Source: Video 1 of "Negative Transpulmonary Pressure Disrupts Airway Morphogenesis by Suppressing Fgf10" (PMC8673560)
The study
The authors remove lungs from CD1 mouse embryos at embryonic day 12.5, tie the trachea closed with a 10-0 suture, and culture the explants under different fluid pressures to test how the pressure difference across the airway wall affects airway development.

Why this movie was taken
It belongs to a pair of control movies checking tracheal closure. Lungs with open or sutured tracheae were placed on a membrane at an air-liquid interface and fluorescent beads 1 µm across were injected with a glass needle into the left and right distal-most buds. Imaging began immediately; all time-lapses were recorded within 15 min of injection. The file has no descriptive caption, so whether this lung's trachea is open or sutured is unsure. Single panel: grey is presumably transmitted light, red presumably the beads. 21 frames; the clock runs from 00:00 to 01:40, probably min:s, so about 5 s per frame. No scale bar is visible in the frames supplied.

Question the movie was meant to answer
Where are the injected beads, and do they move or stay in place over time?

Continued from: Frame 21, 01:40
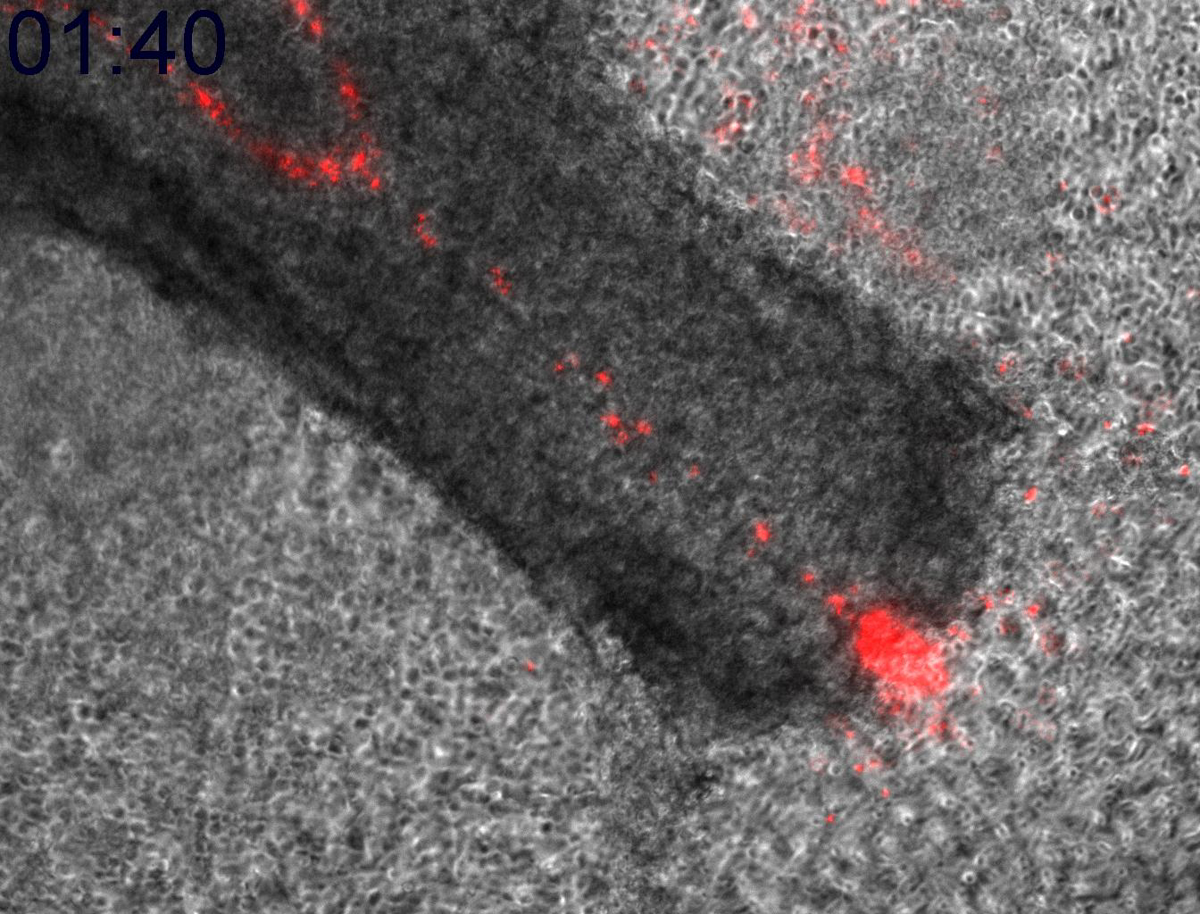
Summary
Embryonic lung epithelium secretes fluid into branching tubes, and outflow resistance helps set the pressure that stretches their walls. Here, beads report whether the injected lumen can empty. The tissue in view is most likely the trachea: a straight, unbranched trunk with a blunt cut end and no knot. At 00:00 beads already line two arms meeting at a presumed carina, a sparse midline file and a packed heap at the cut end. Most of the transport therefore probably happened before imaging, between injection and the first frame.

During the movie nearly all beads inside the tissue keep their places, sharing only the stage drift. One midway bead moves outward by some 60–80 µm: fast until 00:15, almost paused until 00:30, moving again until about 01:10, then still beside its neighbour. The heap does not grow measurably. Outside, loose beads rearrange throughout without a common direction, as Brownian motion predicts. No bulk flow, jet or visible airway contraction occurs.

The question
The beads lie at the presumed carina, along the tracheal midline, in a heap at the cut end and loose on the membrane. Since they were injected into the distal buds, which are out of view, they have probably travelled up the trachea and out, as an open trachea allows. In the paired movie a suture knot is tied across the tissue, beads lie on one side of it and none is seen beyond it. This movie is therefore probably the open control. Within these 100 s most beads stay in place; one clearly moves toward the opening, and a loose bead at the carina wanders a few micrometres. The identification rests on anatomy and on the comparison, since the file has no caption, and the main passage of beads was not filmed. A distal bud with a leaking puncture is a less likely alternative.

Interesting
First, one bead travels outward in two spells, then stops, while close neighbours stay still. I am confident of the motion, which exceeds Brownian motion, but unsure of the cause: residual pressure, a pulse from an airway contraction elsewhere, or settling. Non-adhesive beads, a soluble dye and filming from the moment of injection would test this.

Second, the beads trace a Y: two arms, a junction and a midline file ending in a heap. That is what main bronchi, carina and an open trachea should look like. I am fairly confident of the anatomy. A low-magnification view of the whole explant or E-cadherin staining would settle it.

Third, the trunk shows no narrowing and the beads no shared back-and-forth movement beyond drift. Fetal airway smooth muscle can contract spontaneously, and models predict that with an open trachea such contractions push fluid outward, whereas a closed one permits little flow (PMC4493131). My confidence that the muscle is inactive is low, because 100 s may miss rare contractions. Longer imaging with calcium reporters and a contraction agonist or blocker would tell.

